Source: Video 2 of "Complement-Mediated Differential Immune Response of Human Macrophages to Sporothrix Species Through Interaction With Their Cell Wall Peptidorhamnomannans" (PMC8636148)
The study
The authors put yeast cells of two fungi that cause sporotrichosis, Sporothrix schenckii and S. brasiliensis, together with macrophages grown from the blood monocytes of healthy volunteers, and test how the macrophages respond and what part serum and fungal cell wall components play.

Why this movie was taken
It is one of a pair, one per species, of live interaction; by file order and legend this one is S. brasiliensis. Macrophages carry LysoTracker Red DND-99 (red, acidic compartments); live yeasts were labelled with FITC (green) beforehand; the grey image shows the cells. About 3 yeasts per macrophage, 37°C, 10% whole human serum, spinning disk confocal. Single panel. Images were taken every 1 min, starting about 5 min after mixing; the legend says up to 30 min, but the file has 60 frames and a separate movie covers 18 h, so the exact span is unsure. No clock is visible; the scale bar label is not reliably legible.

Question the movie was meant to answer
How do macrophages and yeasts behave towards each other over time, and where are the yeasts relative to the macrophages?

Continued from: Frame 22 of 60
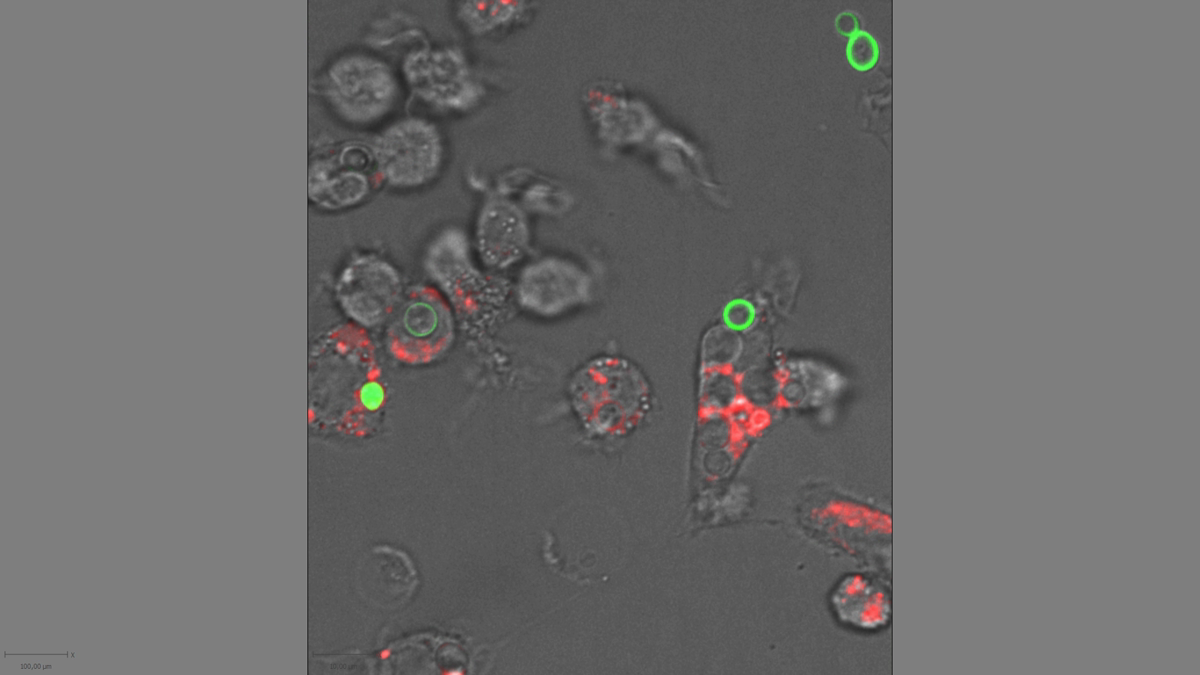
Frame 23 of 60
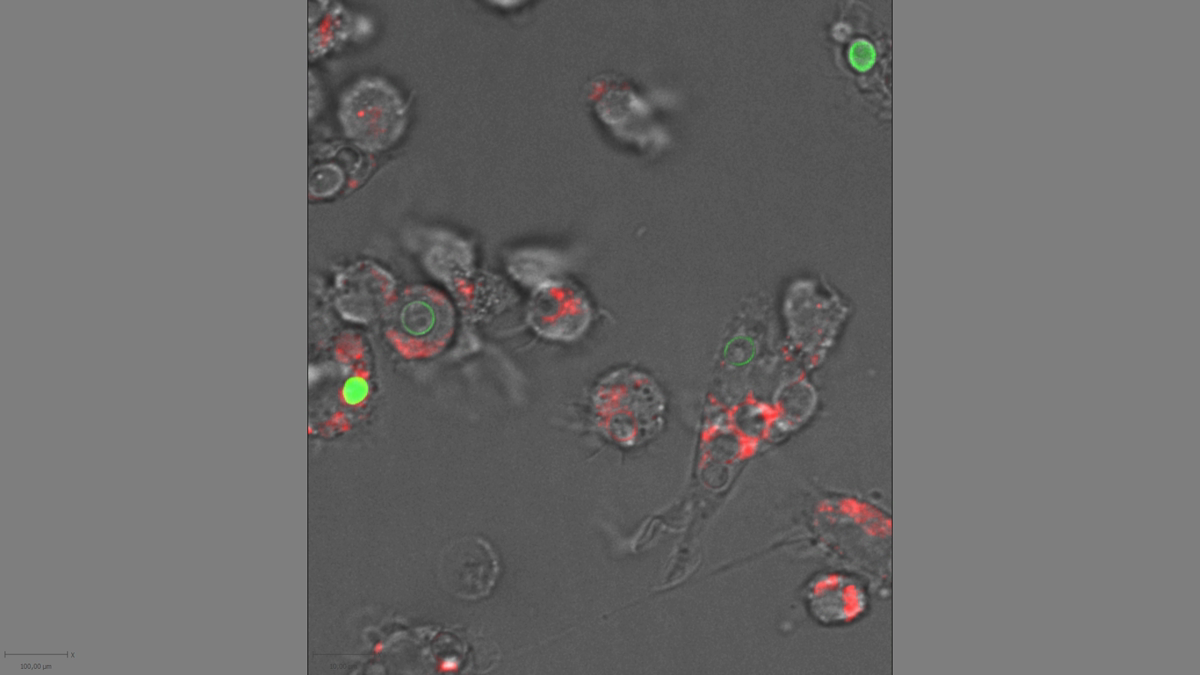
The macrophage that caught the ringed yeast is drawing it inward. The yeast no longer bulges from the margin but lies within the cell's outline, with a granular lamella extending beyond it, as expected if the phagocytic cup has advanced past it. Sealing is unproven, and the thinner FITC ring is not evidence of acidification: there is no LysoTracker rim, and focus has probably shifted. The same cell sends two long, folded processes from its opposite end, so its bias toward the yeast-bearing end was brief. Deeper inside, LysoTracker now nearly encloses one FITC-free body, consistent with lysosomes crowding a phagosome or vacuole.

The other budding yeast is no longer clearly free. A macrophage's granular, ruffled margin has spread around it, suggesting early capture. Its bud remains visible without FITC, probably because of focus.

The central rounded macrophage keeps its thin LysoTracker rim while bearing short spikes. That persistence favours a lasting acidic compartment, probably around a yeast it held at the start.

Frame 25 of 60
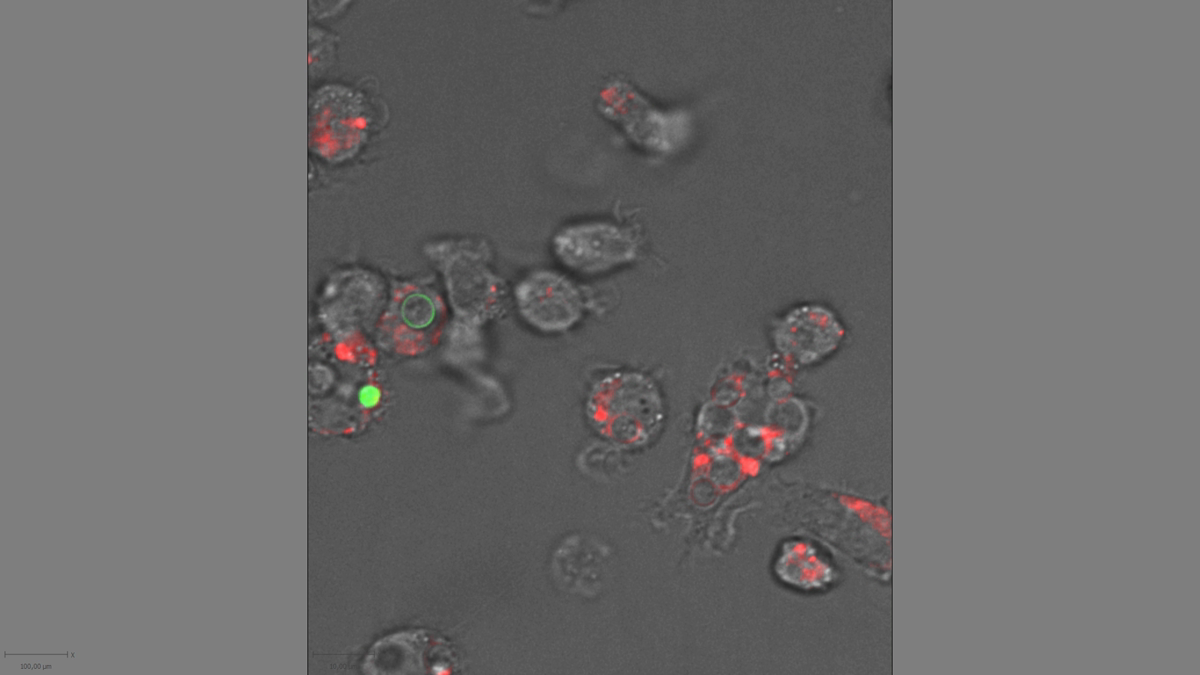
The loaded macrophage is compacting, and its newest phagosome may be maturing. Its long processes collapse into a ruffled fringe, probably through actomyosin contraction. The recently captured yeast loses its FITC ring, and a round body then lies nearer the cell centre with LysoTracker along part of its edge. If this is the same yeast, acidification is possible, but the ring was already thinning before any LysoTracker reached it, and other yeasts, even a free one, have lost FITC for a frame through focus. The LysoTracker edge is therefore the better evidence. At the opposite end, another FITC-free body has gained a thin LysoTracker rim, so the compartments are maturing unevenly.

The filled yeast now sits at its macrophage's margin, away from the main LysoTracker mass, which weakens the case that it occupies an acidic compartment. The budding yeast leaves the field still within its macrophage's spread margin, consistent with attachment.

The central rounded macrophage keeps its LysoTracker rim while replacing spikes with a looped membrane fold, so surface probing continues alongside a lasting acidic compartment.

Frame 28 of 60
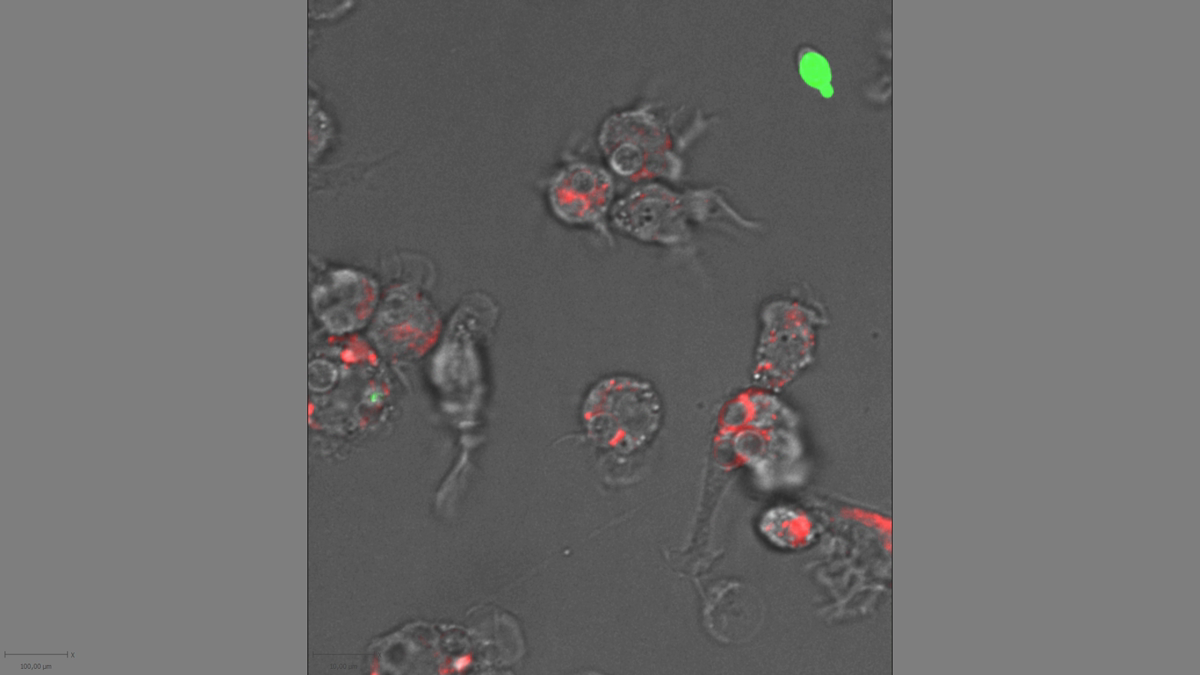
A macrophage has captured another budding yeast and probably engulfed it. The yeast arrives between three macrophages with FITC rings on mother and bud; one frame later a single round body lies inside the upper cell's outline, its FITC faint and then absent. Its wall stays visible in transmitted light, but an earlier yeast did the same while its FITC vanished for one frame and returned, so focus can explain this loss. Acid quenching is possible, though LysoTracker is sparse around it. The bud's position is unclear.

The long-ringed yeast loses its FITC within one frame as its host reshapes, yet a similar round body remains in that host, so it has probably stayed inside rather than left. The filled yeast's FITC shrinks stepwise to a speckle beside LysoTracker spots; it may be slipping out of focus or losing label.

In the multiply loaded macrophage, LysoTracker joins into rims around several FITC-free bodies, suggesting widespread phagosome–lysosome fusion. The cell then contracts, drawing out a long process while one side bulges out of focus.

The central macrophage's LysoTracker rim gives way to a short bar, so that compartment has changed or turned in the focal plane. Another bright budding yeast, still free, has appeared.

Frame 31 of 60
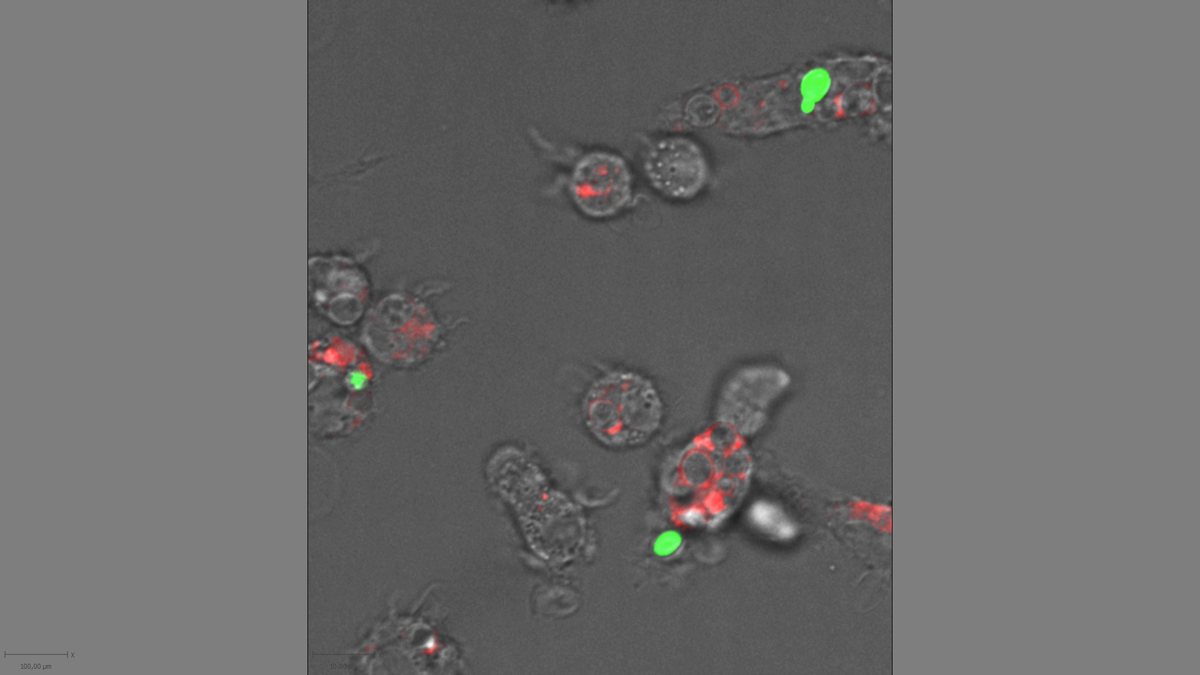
The multiply loaded macrophage is taking on yet another yeast while its earlier compartments stay acidic. A free FITC-bright yeast draws reaching margins from this cell and from the elongated macrophage, which has crawled over from the left-hand cluster. The loaded cell ends up against the yeast while its rival shortens and withdraws, so holding several bodies has not stopped it from capturing more. LysoTracker now rims several FITC-free bodies inside it, though part of that gain is the cell returning to focus. The new yeast has no rim and is attached rather than clearly engulfed.

The upper macrophage of the three-cell cluster unrolls into a long cell, and the free budding yeast now lies within its outline, mother and bud still bright. It could be on top.

In the central macrophage, the bar proves to be a crescent on a rimmed round body, so that compartment may have persisted. The filled yeast regains FITC, so its earlier loss does not show acidification or damage.

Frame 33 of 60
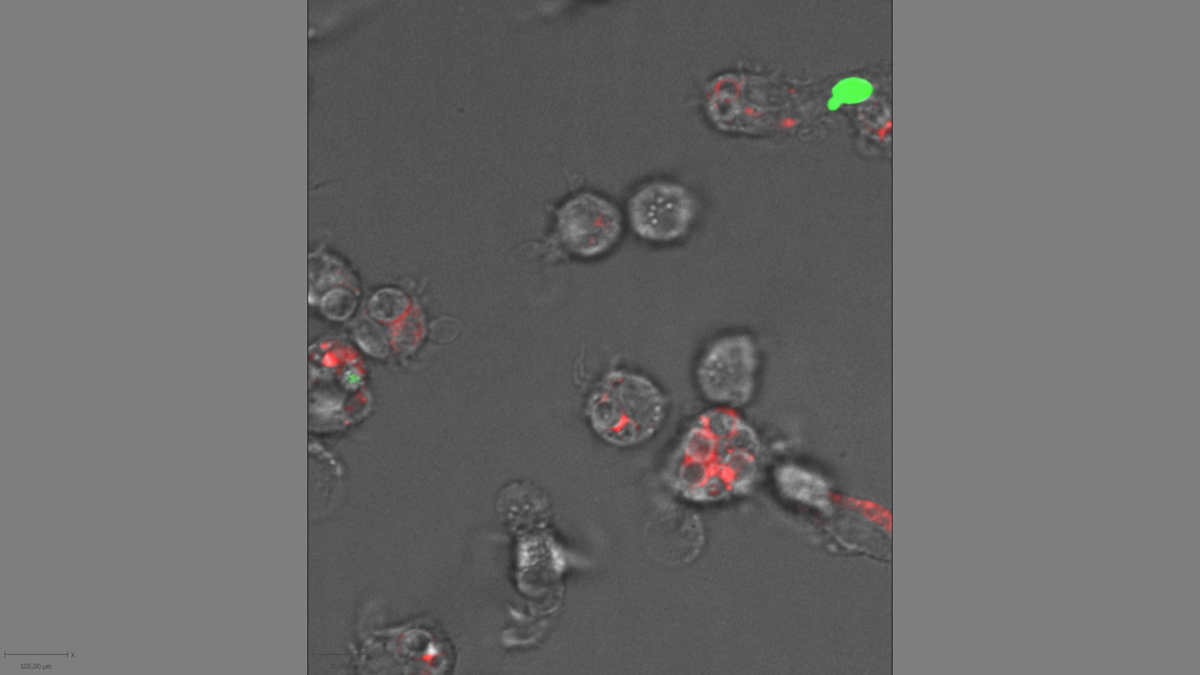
The multiply loaded macrophage keeps its cargo in acidic surroundings: LysoTracker still fills the spaces between its FITC-free bodies and borders several of them, and one now has a faint haze across it. That could be an acidic lumen or lysosomes above it. The bright yeast at its margin disappears within a frame. A small round body with a LysoTracker spot then lies just inside that edge, but it looks smaller than the yeast, so either uptake with label loss or detachment is possible.

The budding yeast in the upper macrophage was probably attached rather than engulfed. As the host shortens, mother and bud end up bridging the gap to its neighbour, still bright and without a LysoTracker rim.

The rival macrophage retreats further and crumples into folds, probably through contraction. In the left-hand cluster, another cell now shows round FITC-free bodies with LysoTracker squeezed between them, either yeasts or vacuoles. The filled yeast dims again, remaining uninformative about acidification.

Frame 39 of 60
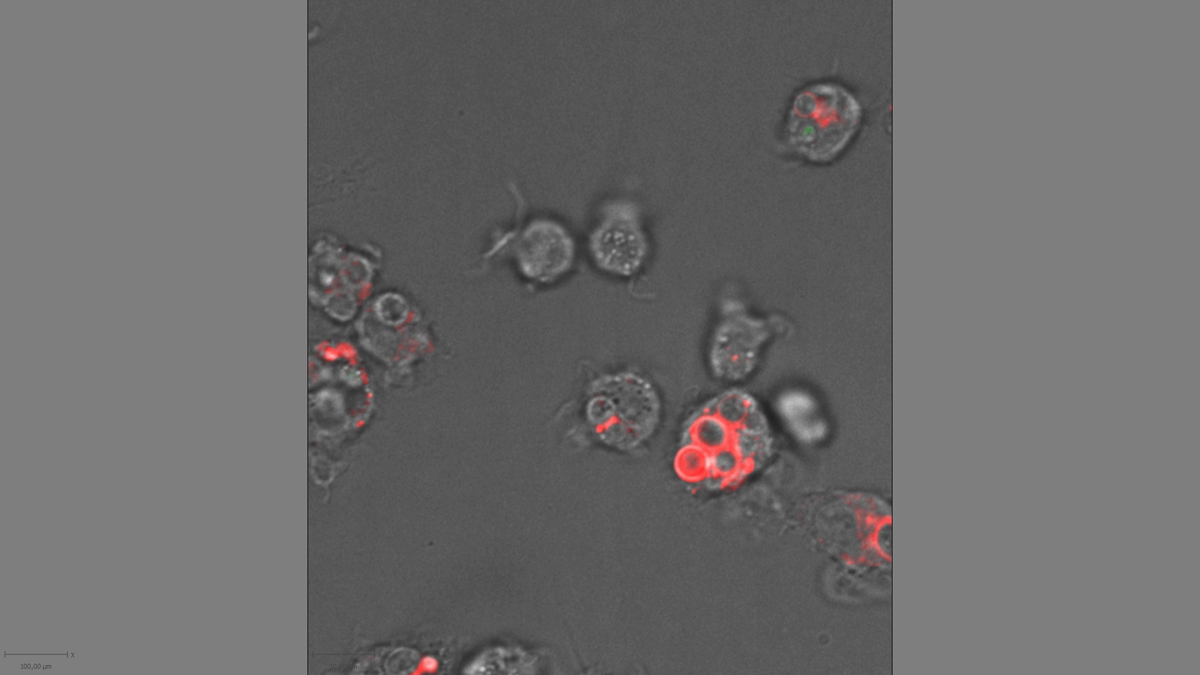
The multiply loaded macrophage is now strongly acidifying its cargo compartments. A thick LysoTracker ring closes around one body, then a second body at the cell's margin fills with LysoTracker within about a frame and keeps a brighter rim through the following frames. Persistence over several frames with sharp walls argues against focus alone. Continued lysosome fusion and proton pumping probably drive this. A speck positive for both FITC and LysoTracker shows for two frames near its edge, perhaps from the bright yeast it contacted. Neighbouring bodies keep dark centres, so compartments mature unevenly.

The bright budding yeast moves with the upper macrophage's neighbour, and its mother cell turns LysoTracker-positive within about two frames while FITC stays saturated. Bleed-through is unlikely, because the equally bright yeast had almost no such signal before. Acidic enclosure with dye entering the yeast is the likeliest reading; in Candida, LysoTracker entry marks fungal death (PMC11482207), but death is not shown here. The upper macrophage rounds up around LysoTracker-bordered bodies, one faintly FITC-positive, supporting a yeast inside.

The rival macrophage leaves the field. A different small rounded cell beside the loaded one lifts out of focus, and the macrophage beyond it shows a LysoTracker-rimmed body. Two central macrophages without visible yeasts pivot around each other, showing little LysoTracker signal.

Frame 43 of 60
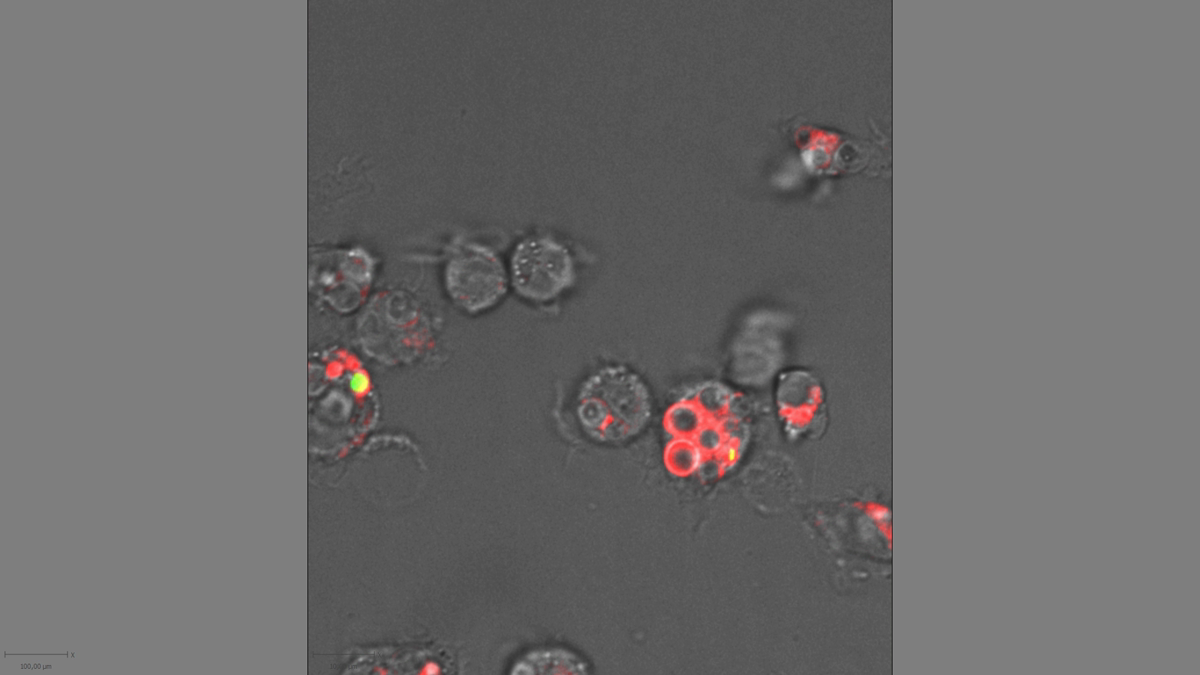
The multiply loaded macrophage keeps its cargo in strongly acidic compartments while barely moving. LysoTracker rings stay thick around two bodies and continue between the others through every frame, as expected if proton pumping is sustained. The marginal body that had filled ends with a darker centre inside its rim, so its lumen is not evenly loaded with dye. A speck positive for both FITC and LysoTracker returns at the end, near the edge where one showed several frames before; it could be yeast material in an acidic compartment.

In the left-hand cluster, the filled yeast's FITC returns and stays bright beside the acidic mass, and LysoTracker begins to overlap it, covering about half its extent by the end. The same yeast was equally bright earlier without LysoTracker, so the overlap is probably real. Its FITC is saturated, so partial quenching could be hidden, and bright FITC does not rule out acid around it.

The upper macrophage throws out ragged processes, then contracts around LysoTracker-bordered bodies, its FITC no longer visible. The small rounded cell beside the loaded macrophage returns to focus with LysoTracker massed beside a round body. The two macrophages without visible yeasts travel together toward the left-hand cluster, still with little LysoTracker signal.

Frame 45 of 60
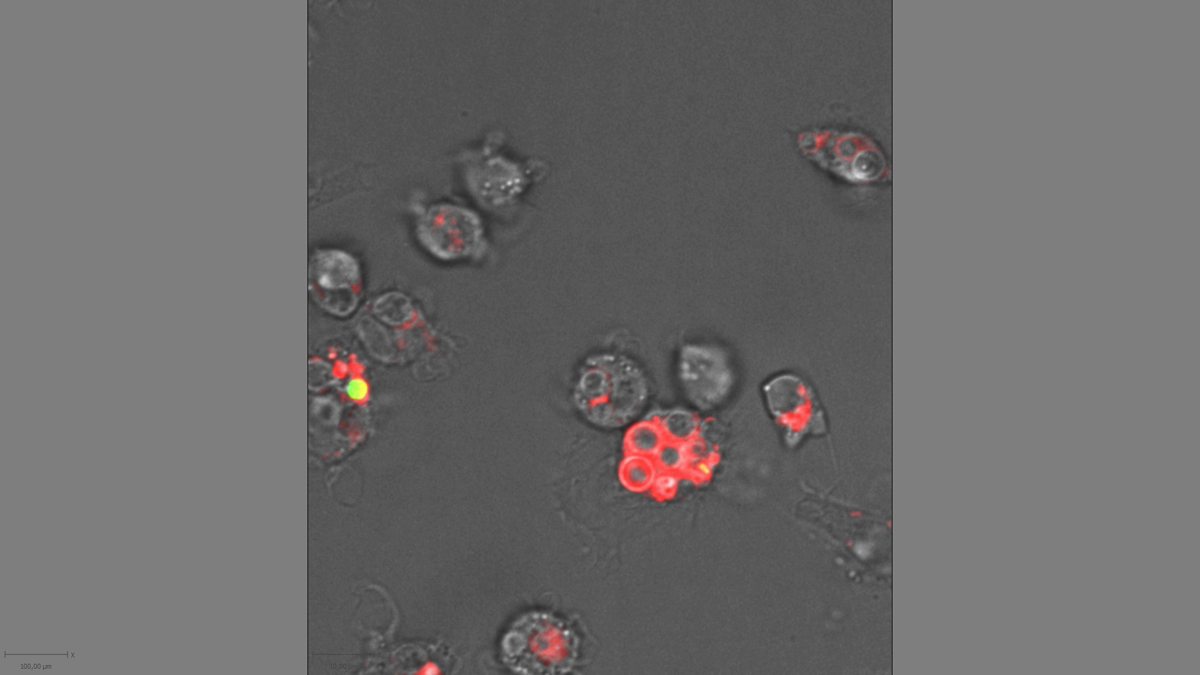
The multiply loaded macrophage is still acidifying its cargo while beginning to move again. Its thick LysoTracker rings persist, and a dark body at its lower edge gains LysoTracker over two frames until signal covers most of it, probably through further lysosome fusion, though lysosomes could have slid over it. The speck positive for both FITC and LysoTracker persists, which supports labelled yeast material in or beside an acidic compartment. It is far smaller than a whole yeast profile, so it could be a fragment or the edge of a yeast lying mostly out of the plane. A thin, folded lamella spreads from the opposite side to the speck as the cell shifts that way against the central macrophage, so a heavy load has not stopped it from spreading.

The upper macrophage smooths into a spindle, with LysoTracker rimming one body but not its bright-walled neighbour, another sign of uneven maturation.

The two travelling macrophages veer away from the left-hand cluster; one now shows scattered LysoTracker spots, possibly ordinary lysosomes coming into focus. The filled yeast keeps its FITC at the acidic mass while LysoTracker overlaps most of it.

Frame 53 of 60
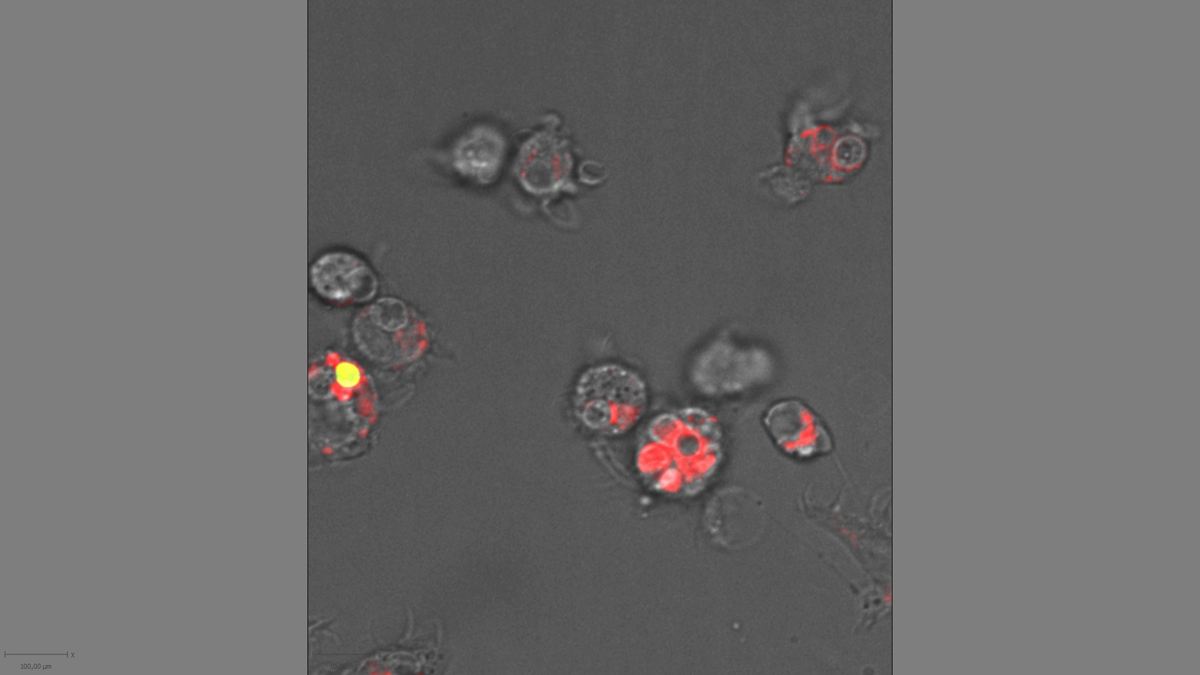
The multiply loaded macrophage is compacting while keeping its cargo acidic. It withdraws the lamella it had spread, and two LysoTracker rings become mostly filled lobes around the middle of the interval, staying so to the end. Dye-filled lumens could explain this, as could a changed optical plane through the same compartments, since the cell reshapes. One body keeps a dark centre, so maturation remains uneven. The speck positive for both markers comes and goes and is out of view at the end, so it cannot show digestion. The thin, pale round membrane seen near this cell before is again beside it, perhaps a bleb or folded lamella.

In the left-hand cluster, the filled yeast becomes almost entirely LysoTracker-positive while its FITC stays saturated. Bleed-through is unlikely, because it was as bright in FITC before with almost no LysoTracker. Dye accumulating in the yeast within an acidic compartment is likeliest, though overlying lysosomes are possible, and saturated FITC cannot report its pH.

The upper macrophage rounds up, throwing out ragged processes, and ends with a thin LysoTracker rim on a granular round body, possibly its previously unrimmed yeast. The travelling pair stays together; one shows LysoTracker spots again, so its earlier scarcity was partly focus.

